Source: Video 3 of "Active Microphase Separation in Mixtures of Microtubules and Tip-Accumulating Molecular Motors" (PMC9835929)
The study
The authors mix purified, stabilised microtubules (bovine brain tubulin, GMPcPP) with full-length human kinesin-4 (Kif4A), a motor that walks to microtubule plus ends and accumulates there, with ATP and an ATP regeneration system. They film how the mixture organises under different conditions. There are no cells.

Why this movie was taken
To test the role of initial conditions, a sample with a low filament concentration was placed in a tall chamber (250 µm) and imaged by spinning-disk confocal microscopy (40x). Kinesin-4 (GFP) is shown in blue and tubulin (Alexa 647) in black on a light background. Left: 3D view of the imaged volume, with two heights marked by black lines. Right: the x-y image at each marked height, upper and lower. The printed clock runs from 0 to 496 min. No scale bar is visible, and the exact protein concentrations for this sample are not given.

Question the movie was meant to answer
How are microtubules and kinesin-4 distributed and arranged at different heights in the chamber, and does this change with time?

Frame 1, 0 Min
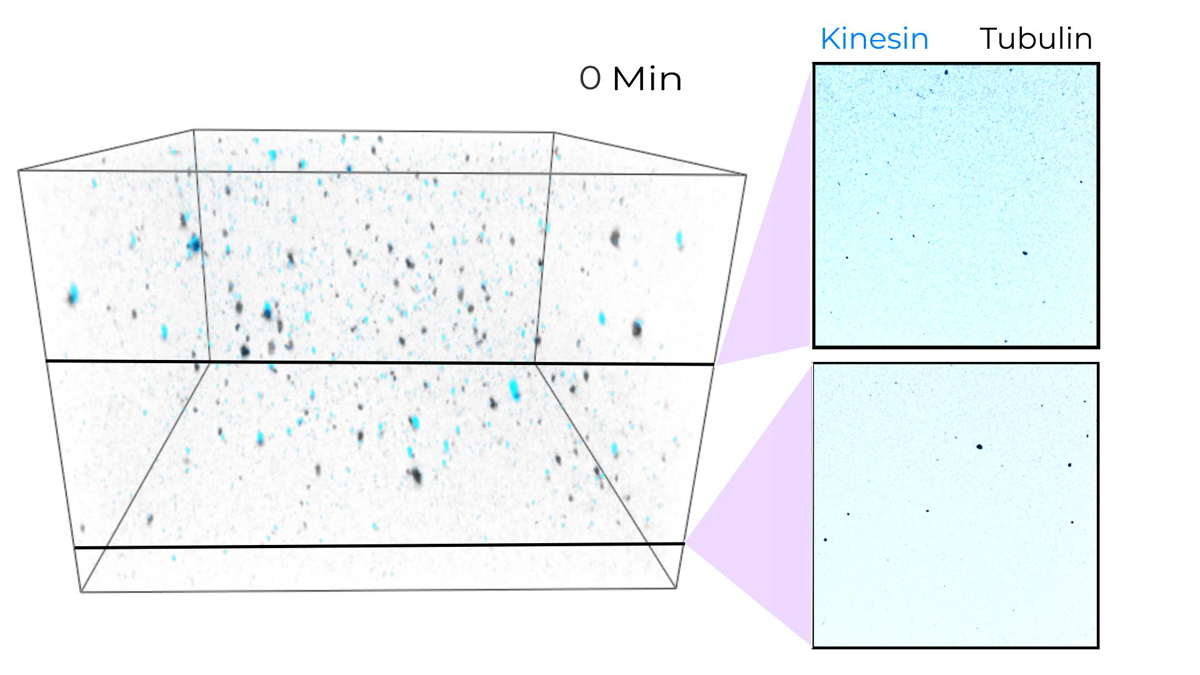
The system is a cell-free mixture of stabilised microtubules and the motor Kif4A. GMPcPP keeps the filaments from growing or shrinking appreciably, so any structure must come from motors and filaments rearranging, with the regeneration system replenishing the ATP that kinesin-4 spends. Each motor walks to a microtubule's plus end and lingers there, building up a motor-rich tip. In other work, tips that meet can stick together, gathering plus ends at a shared core with the filaments pointing outward as an aster. Here the filaments are dilute and the chamber tall, so the test is whether sparse microtubules still find one another, and whether what they build stays suspended or collects at a particular height.

At the start the material is dispersed, with no connected network. Small tubulin-rich and kinesin-rich clumps are scattered through the volume, most numerous in its upper and middle parts and few near the bottom. The upper plane carries fine speckle and a stronger kinesin haze, while the lower plane has only a few compact tubulin spots, although imaging depth could contribute to that difference. Some clumps pair kinesin with tubulin, as expected if motors have begun clustering filament ends, but individual filaments and their polarity are not resolved. The larger clumps may be early assemblies or aggregates present from mixing.

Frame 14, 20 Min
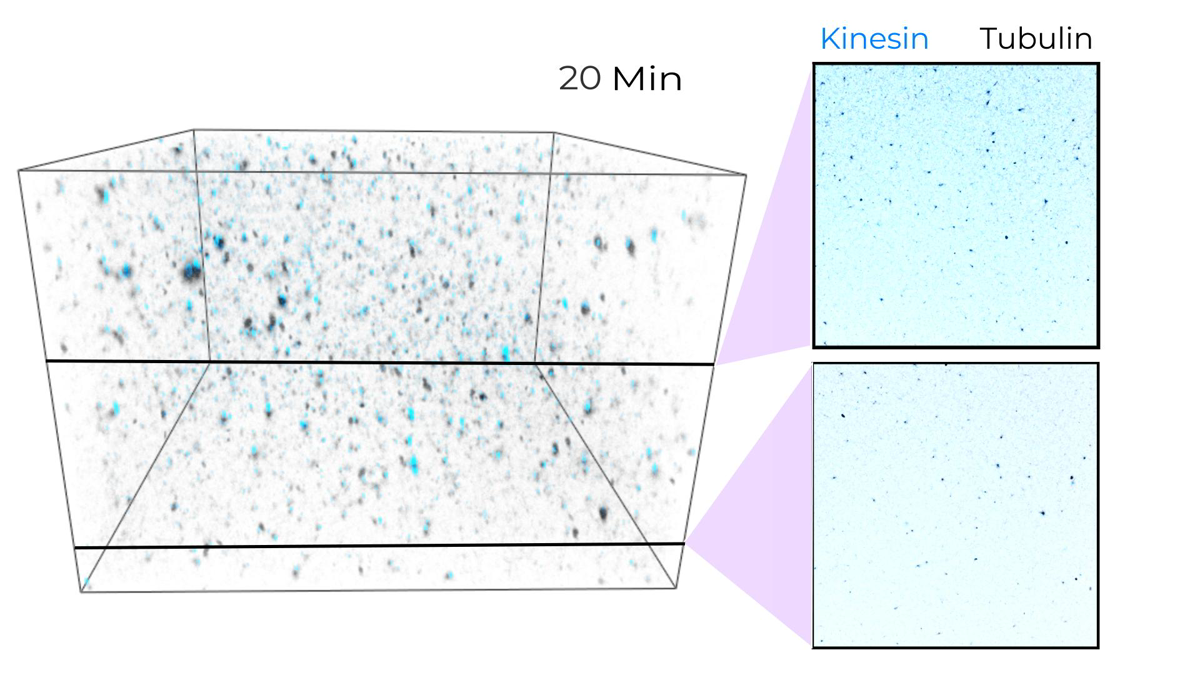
The sparse microtubules are finding one another and condensing into many small assemblies suspended in the fluid. Between 0 and 20 min, small clumps multiply throughout the volume, gradually at first and most obviously after about 14 min. Many carry kinesin and tubulin together, and both planes gain discrete specks. Because GMPcPP filaments barely grow, the new spots probably come from filaments too small or dispersed to register earlier. Diffusion would bring their motor-rich plus ends into contact, and kinesin-4 would hold them together as small asters, although no radial arrangement is resolved.

The assemblies form at many heights, with fewer near the bottom, so settling alone does not explain the increase and no dense layer has collected there. Several larger clumps persist with little displacement, in keeping with material present from mixing. One large kinesin–tubulin clump appears by 14 min, but whether it drifted in or formed by fusion is unclear. Nothing yet links the assemblies into a network.

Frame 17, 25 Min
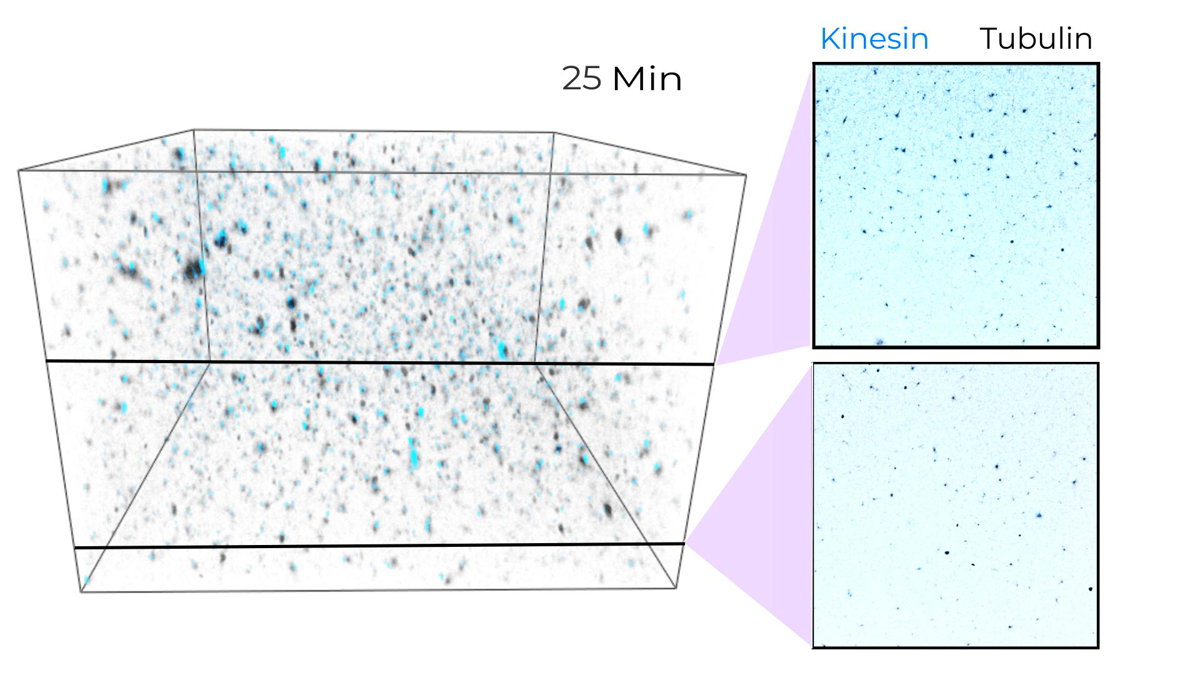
The assemblies continue to form and spread through the chamber, with no switch to a new kind of organisation. Between 20 and 25 min, small kinesin- and tubulin-bearing specks become somewhat more numerous in the middle and lower volume, and the lower plane gains a few more. They remain separate. Local clustering by plus-end motors could supply them, but so could slow sinking of assemblies from above; without tracks of individual specks, the two can't be told apart. The bottom still holds no dense layer, so any settling is at an early stage.

The largest tubulin-rich clumps stay nearly in place, while smaller neighbours rearrange around them. One compact, kinesin-bright body in the lower half also persists with little visible tubulin, so it is probably a motor aggregate rather than an aster. Its vertical stretch may just be axial blur.

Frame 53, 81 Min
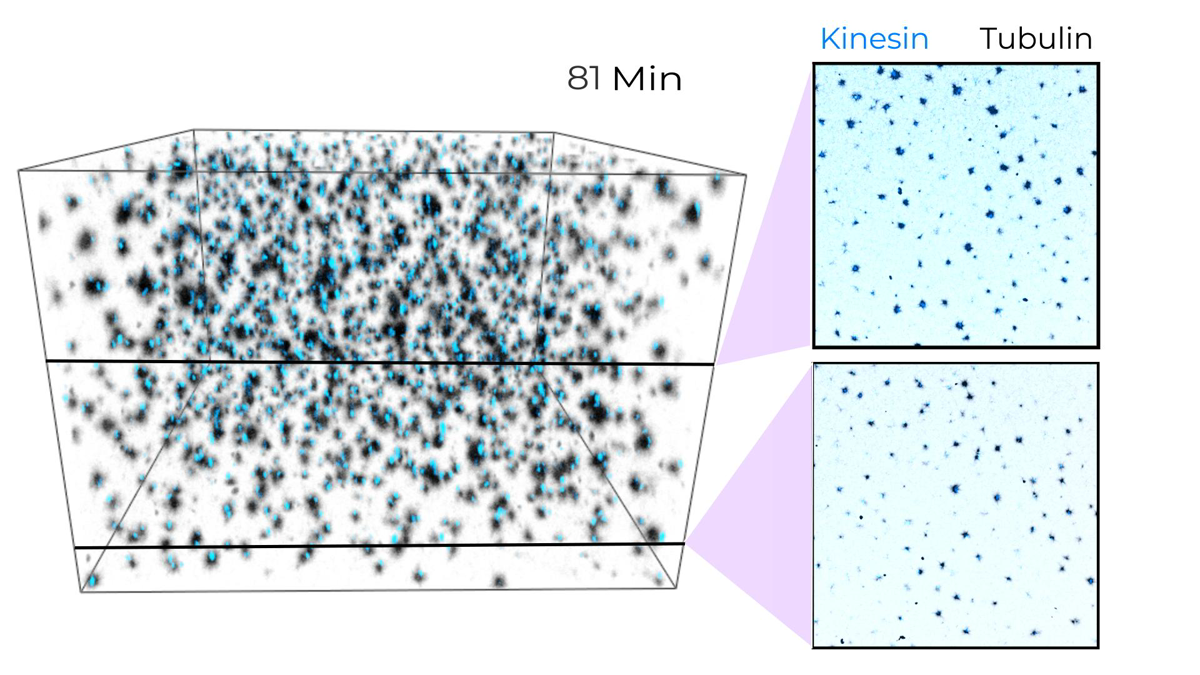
The microtubule assemblies are now growing as well as multiplying, by collecting filaments and probably by fusing with neighbours. Between 25 and 81 min, and most clearly after about 43 min, fine specks give way to larger bodies throughout the volume. Many have a compact kinesin spot within a broader tubulin halo, and some in both planes have spiky outlines. This strengthens the aster reading: kinesin-4 probably holds plus ends in the core while filaments project outward, though polarity is not resolved. Since GMPcPP filaments barely elongate, the added tubulin should come from capture or merging. Each longer-reaching aster should meet more neighbours, which may explain the faster growth.

The lower plane follows the same course with smaller bodies than the upper plane. Assemblies are still densest higher up, with no layer at the bottom, so growth in suspension outweighs any settling so far. Crowding in the 3D projection makes some appear joined, but the planes show separate asters, not a network.

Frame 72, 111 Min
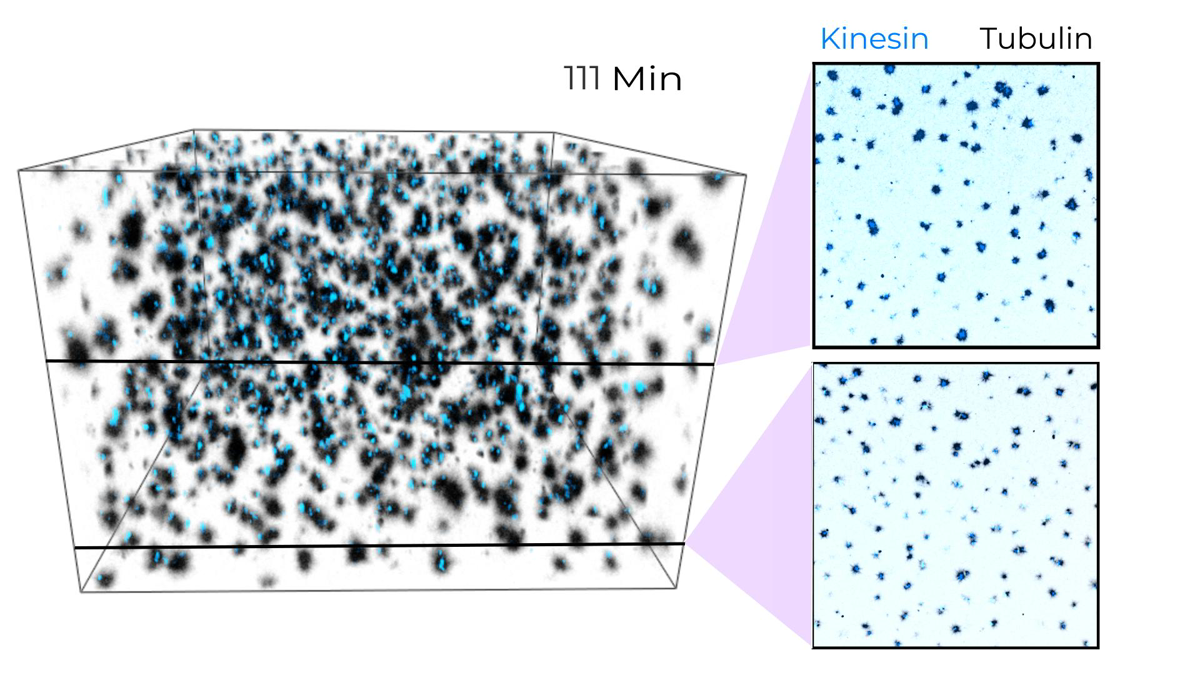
The assemblies are coarsening: in the upper volume, many small bodies give way to fewer, larger ones with clearer gaps between them. The change is gradual, becoming plain after about 97 min. Several of the larger tubulin bodies now contain more than one kinesin spot, which favours fusion of neighbours over capture of single filaments alone. Probably kinesin-4 on one aster's plus ends engages filaments of another and holds the two together, while their cores remain distinct for a time. Overlap in the projection could mimic some of these, but the upper plane also shows broader, lobed bodies.

The lower plane changes differently, gaining many separate assemblies as well as larger ones. Growth in place could explain this, but larger asters should also sink faster, so arrivals from above are increasingly plausible; no single body can be followed down to prove it. The bottom still has only scattered bodies, and the planes show no connected network.

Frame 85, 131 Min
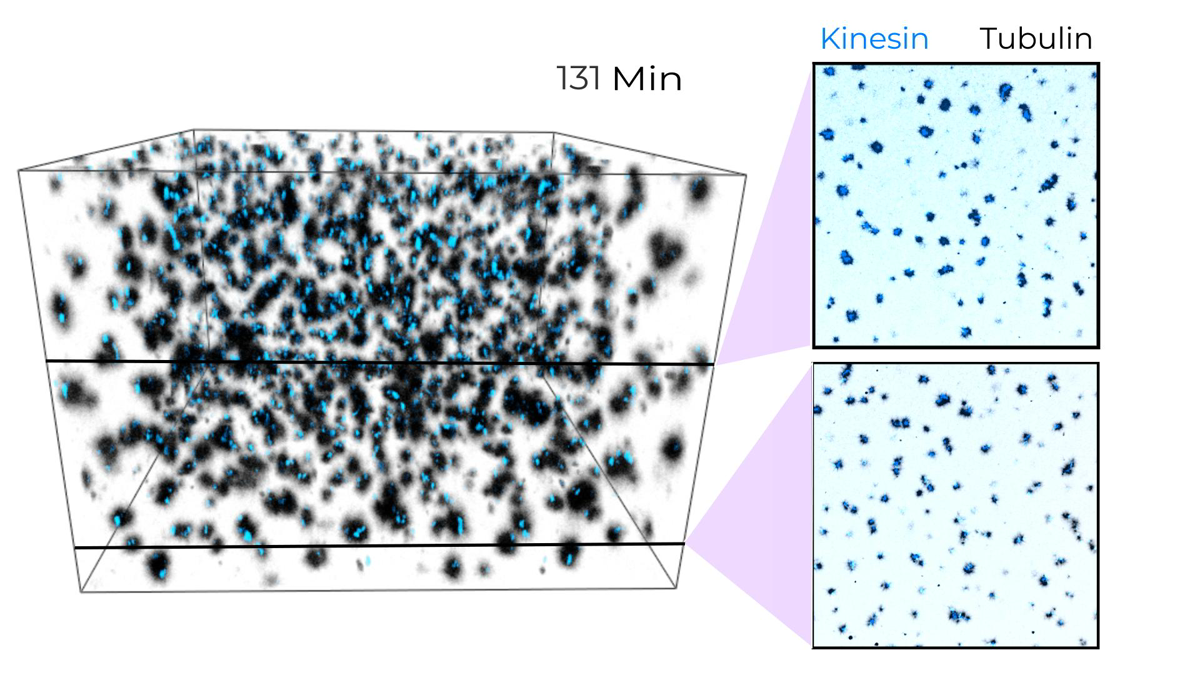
Coarsening now reaches the lower part of the chamber: asters there join into fewer, bulkier clusters, repeating what the upper volume began earlier. Between 111 and 131 min the lower plane's many small, separate bodies give way gradually to larger, lobed ones, several holding more than one kinesin spot. This favours merging, with kinesin-4 probably bridging neighbouring asters before their cores combine, although bigger bodies sinking into the plane would look similar.

In the upper plane, assemblies stay separate and shift position. A few line up in short rows, which could be asters beginning to link or chance neighbours. The kinesin haze persists there, perhaps unbound motor or out-of-focus assemblies.

The lower third of the volume fills with larger bodies while the top remains crowded, so any net settling is slow. Large assemblies near the floor are still isolated, with no sediment layer and no connected network.

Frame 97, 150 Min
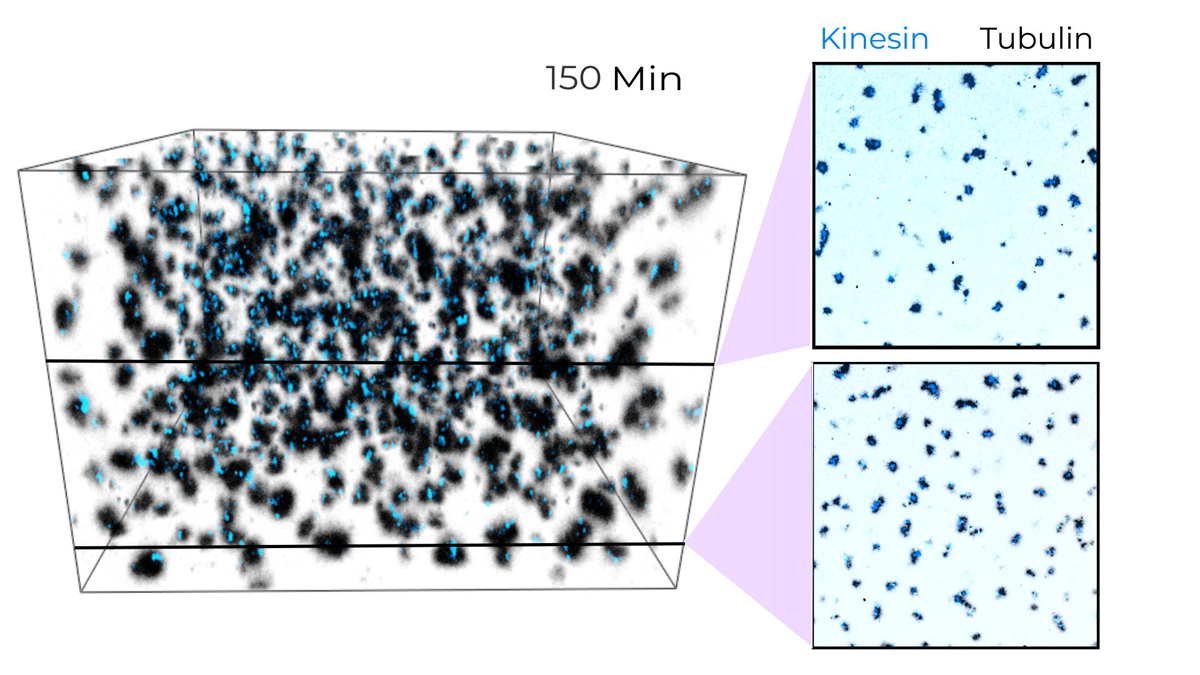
The balance between heights is shifting: the upper plane is losing asters while the lower plane keeps or gains them, so the lower one now holds the more crowded population. Between 131 and 150 min the upper plane thins gradually, leaving wider gaps and some lobed bodies with several kinesin spots. Fusion alone could thin it, with kinesin-4 bridging neighbours into fewer clusters. But the lower plane gains larger, irregular or elongated clusters without a matching loss in number, which suggests it is also receiving material. Slow sinking of the larger asters now looks more likely than before, although no single body can be followed from one plane to the other.

The short rows in the upper plane did not persist as chains, so they were probably chance neighbours, or merged or left the plane. The top of the volume remains populated, only scattered bodies lie near the floor, and there is still no sediment layer or connected network.

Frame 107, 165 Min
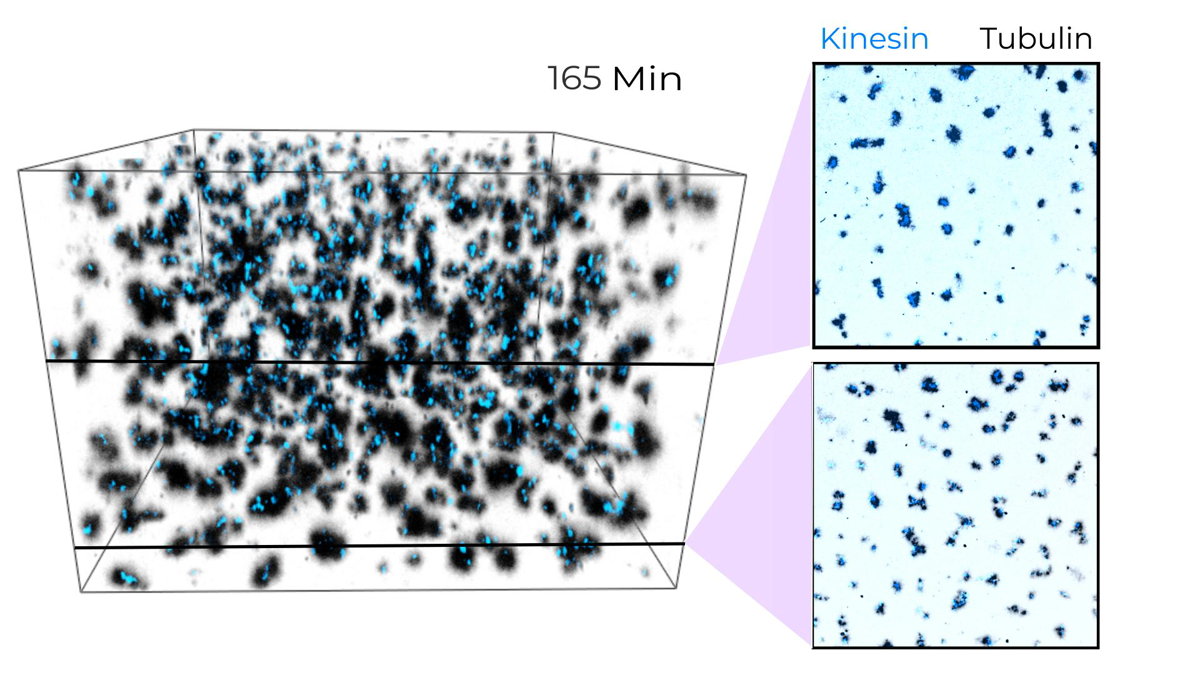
Asters are still joining into composite clusters, and at least some of these contacts now last. In the upper plane, neighbouring bodies form a short bar by about 158 min that is still there at 165 min, and a lobed cluster nearby also persists from about 161 min. This suggests real attachment, unlike the earlier rows that dispersed. Along the middle of both composites, kinesin fills a nearly unbroken band with tubulin around it. The cores of joined asters have therefore probably merged, so that kinesin-4 holds the plus ends of both in one elongated core. The kinesin signal is strong enough to saturate, so cores that only touch could look continuous too.

The lower plane remains the more crowded, with more irregular bodies than the upper one and more material than at 150 min. Two large bodies in the lower volume keep almost the same height throughout, so they are sinking very slowly or already resting on the floor. The floor recedes upward in the oblique view, which makes these two cases hard to separate. No connected network is visible in either plane.

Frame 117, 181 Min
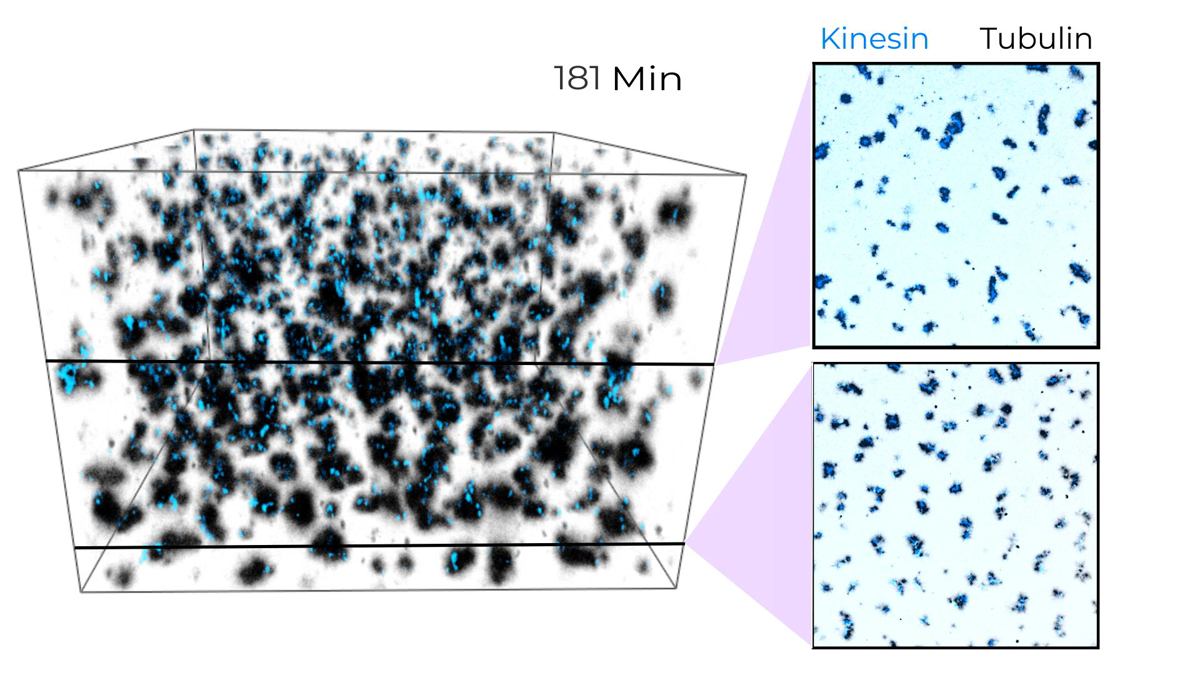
The asters are now building bulkier and more elongated composites, while those at the two heights differ in how freely they move. In the upper plane a lobed cluster enlarges from about 170 min and stays large to 181 min, and several other bodies become elongated. Kinesin runs as a continuous or lobed band inside them with tubulin around it, so asters are probably joining end to end or side by side and sharing a longer core. Capture of single microtubules would not give such shapes. The bar in this plane bends by 170 min and is not recognisable by 176 min, so it held together for at least 10 min before it folded, tilted or left the plane.

In the lower plane many clusters keep nearly the same positions while their outlines shift, and the pattern there survives over 15 min clearly better than the upper one. That is consistent with clusters resting on or near the floor, or drifting very slowly. Below the upper plane, the volume shows chunkier bodies with clearer gaps, so coarsening continues there. The lower plane's clusters remain separate, with no connected network.

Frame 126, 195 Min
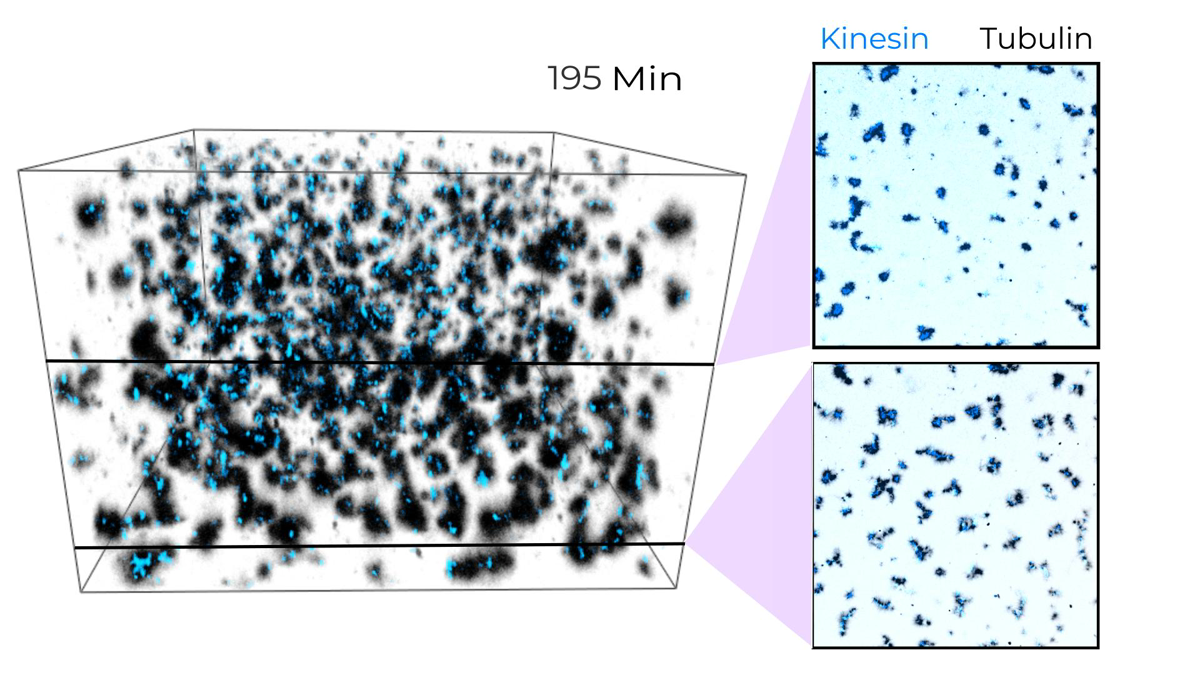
Settling and joining now appear to be acting together on the asters. Near the front of the volume, a kinesin-bright composite shifts gradually from around the lower marked height to below it between 181 and 195 min, and a compact body just above the upper plane also edges downward from about 186 min. Unlike the earlier population shift, these are individual candidates for sinking, though horizontal drift toward the viewer could look similar in perspective.

Near the floor, two adjacent bodies become one elongated composite by about 191 min and stay together at 195 min, probably because kinesin-4 bridges their filaments. In the lower plane many clusters hold their approximate places but become more branched, with patchy kinesin inside; this view does not settle whether their cores have merged. The upper plane's bodies change too much to follow; by 195 min most there are small and compact, apart from a few larger clusters. The planes still show separate clusters, not a connected network.

